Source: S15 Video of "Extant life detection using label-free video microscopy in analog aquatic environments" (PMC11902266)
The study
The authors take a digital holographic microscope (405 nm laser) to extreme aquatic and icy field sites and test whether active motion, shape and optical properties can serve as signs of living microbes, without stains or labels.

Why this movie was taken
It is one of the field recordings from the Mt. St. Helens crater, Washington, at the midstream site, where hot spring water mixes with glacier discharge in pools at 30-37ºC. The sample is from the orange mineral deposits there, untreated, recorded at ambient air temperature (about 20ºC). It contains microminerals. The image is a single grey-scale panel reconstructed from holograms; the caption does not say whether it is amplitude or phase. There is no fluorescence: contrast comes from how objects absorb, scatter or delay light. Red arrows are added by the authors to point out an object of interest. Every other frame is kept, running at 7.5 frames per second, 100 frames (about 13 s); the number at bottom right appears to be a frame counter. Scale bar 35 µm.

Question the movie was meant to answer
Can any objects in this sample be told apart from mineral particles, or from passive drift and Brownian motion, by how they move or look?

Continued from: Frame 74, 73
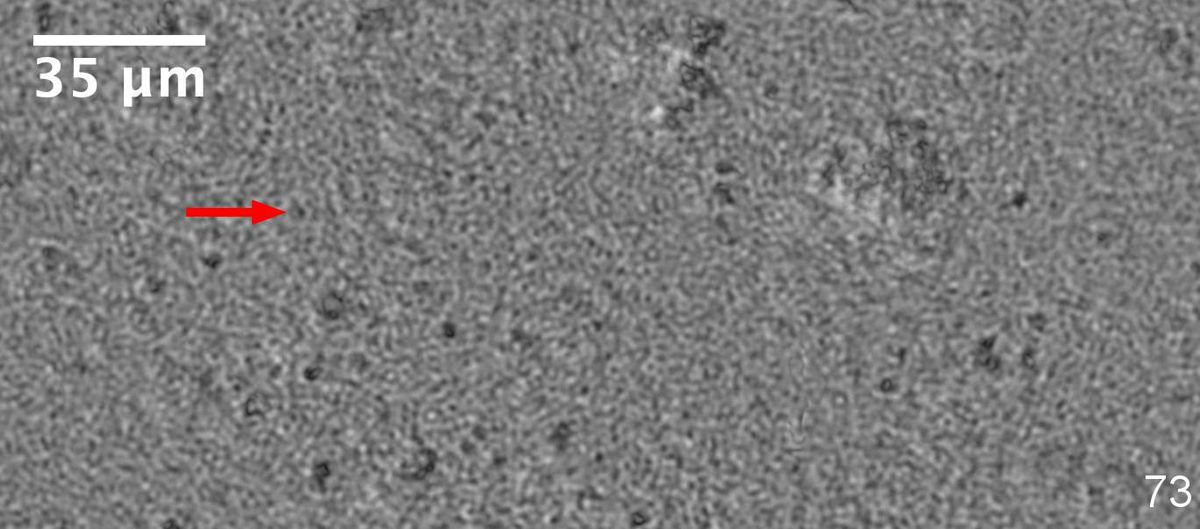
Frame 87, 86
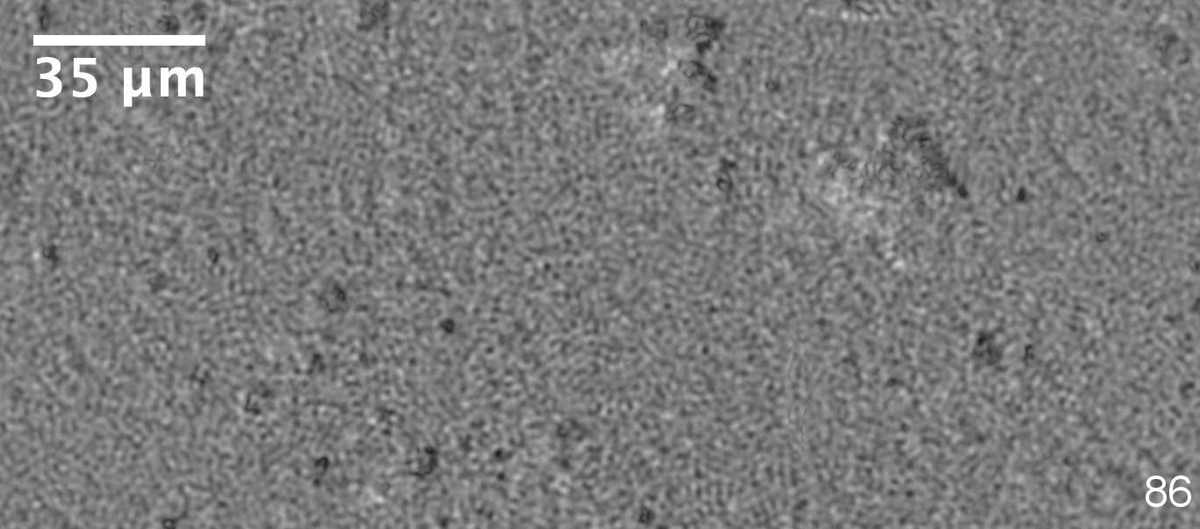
The probable swimmer now makes its longest run, travelling about 60 µm rightward and toward the top of the field before leaving the view across the top edge. It never doubles back, while most grains shift less than about 1 µm. The course follows the direction of the earlier flow pulse, but these nearly still grains rule out another such sweep across the field, so self-propulsion is by far the better explanation.

Steady flagellar thrust without a major reorientation would produce such a run. Its track leaps about 12 and 18 µm at two steps, but the recording skips frames at both: speckle there changes as much as in three or four ordinary intervals. Allowing for this, the run lasts about 2.4 s at near 25 µm/s, ranging from roughly 18 to 34 µm/s. That is an ordinary pace for a flagellated bacterium; *Bacillus subtilis*, for example, averaged 16-24 µm/s at 28-44ºC (PMC9069135). A small flagellate is not excluded.

A compact, slightly elongated dark body about 3 µm long travels just ahead of the arrow tip in several frames, and reappears there after each leap, so the run does not rest on the arrow alone. The aggregates change outline in place, probably through focus, and show no locomotion.

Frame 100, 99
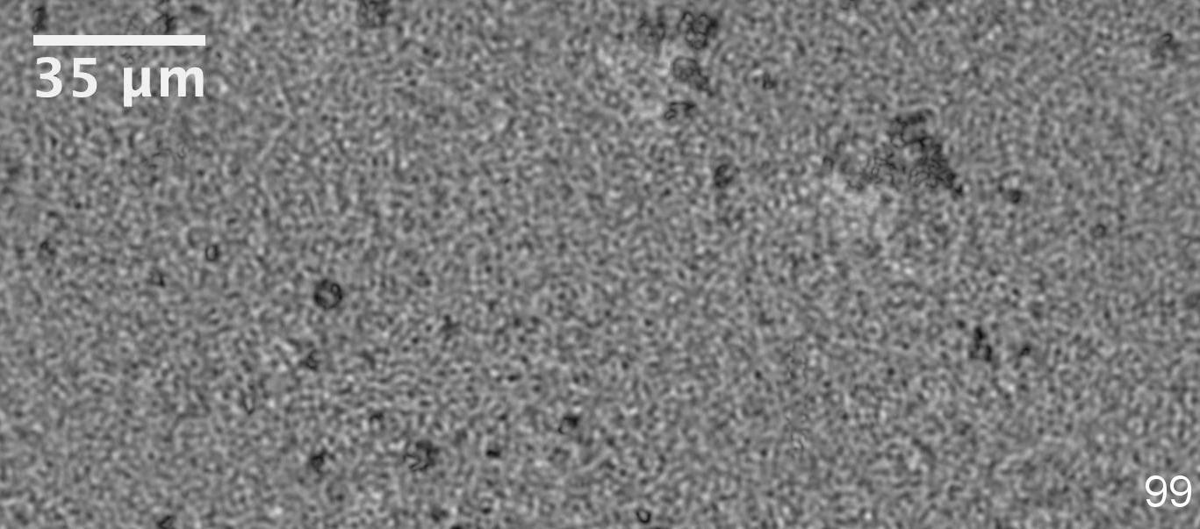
With the probable swimmer gone, the remaining population behaves as passive material and serves as the control for its earlier track. Over at least 1.7 s, and nearer 2.8 s with skipped frames, most grains shift only 0.5-1.3 µm, mostly leftward, and largely keep their arrangement. The slow leftward flow has apparently returned after the pulse, with diffusion adding scatter of similar size. None darts, turns back or keeps a course of its own, whereas the swimmer covered over 50 µm in a similar time.

Stillness does not mean lifeless. One rounded body about 6 µm across sharpens into a dark ring with a paler centre while drifting with the rest. It could be a resting cell, but a mineral grain coming into focus would look the same. The large aggregate darkens in place, probably also through focus, and could still hide attached bacteria.

Motion thus singles out one probable living cell, seen directly only in some frames and through the authors' arrow in the others; shape alone settles nothing.

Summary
The drop of spring water carries mineral grains and aggregates that move passively, plus one probable swimming cell. Passive particles drift slowly leftward and jitter by diffusion. The swimmer keeps its own course, probably by rotating flagella, which are not resolved. The recording skips frames at many steps, so real time runs longer than the nominal 13.2 s; the speeds here allow for that.

It first turns sharply back at about 15 µm/s (clock 0-11), then slows and turns. It runs across the flow at about 20 µm/s (clock 20-32), then slows and reorients within a small area, including one 11 µm dart leftward (clock 34-57).

Around clock 60-66, a flow pulse carries nearby grains about 8-10 µm rightward and upward, then fades. The tracked point is carried rightward too, but ends about 6 µm below where those grains' motion would have taken it. After a pause it runs again (clock 66-73) and leaves on its longest course, about 60 µm at near 25 µm/s (clock 73-84). The remaining particles then only drift, while aggregates change outline, probably with focus (clock 86-99).

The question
The movie answers partly. Movement separates one probable living cell from the minerals: its turns and runs at clock 0-11, 20-34, 48-56 and 66-84 far exceed diffusion while neighbouring grains barely move. Clock 60-61 is ambiguous because flow carries everything, and clock 86-99 shows how passive particles behave.

Appearance does not separate them. The swimmer is sometimes a compact or slightly elongated body of 2-4 µm, overlapping the grains, and outlines change with focus. It is faint but real: a dark body recurs just ahead of the authors' arrow, even after the track's largest leaps. It is lost in many single frames, where the track rests on the arrow. Non-moving particles could still be living cells, so this does not measure how many are alive.

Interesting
1. The swimmer alternates long runs with local reorientation (clock 28-34, 34-57, 73-84). This could be a search pattern, such as run-reverse or run-tumble, or response to a nearby surface. Confidence is moderate that the pattern exists, low for its mechanism. Three-dimensional tracking of many cells, with and without chemical gradients, would test it.

2. The swimmer holds similar speeds, about 15-25 µm/s, in its separate runs at about 20ºC, below its pool temperature (clock 23-32, 52-56, 68-84). The apparent sprints fall on skipped frames, so a steady bacterial motor explains the runs without an unusually fast cell. Its motility may tolerate cooling. Confidence is moderate for the speed, low for identity. Recording every frame with time stamps at 20-37ºC, with flagellar staining or electron microscopy, would help.

3. A body that looked like an irregular clump at clock 0 appears as a dark ring with a paler centre at clock 99. It could be a cell, perhaps mineral-coated, but a grain changing focus or orientation is at least as likely. Confidence in life is low. Refocusing the holograms through depth, DNA staining and elemental analysis of the same body would distinguish these.

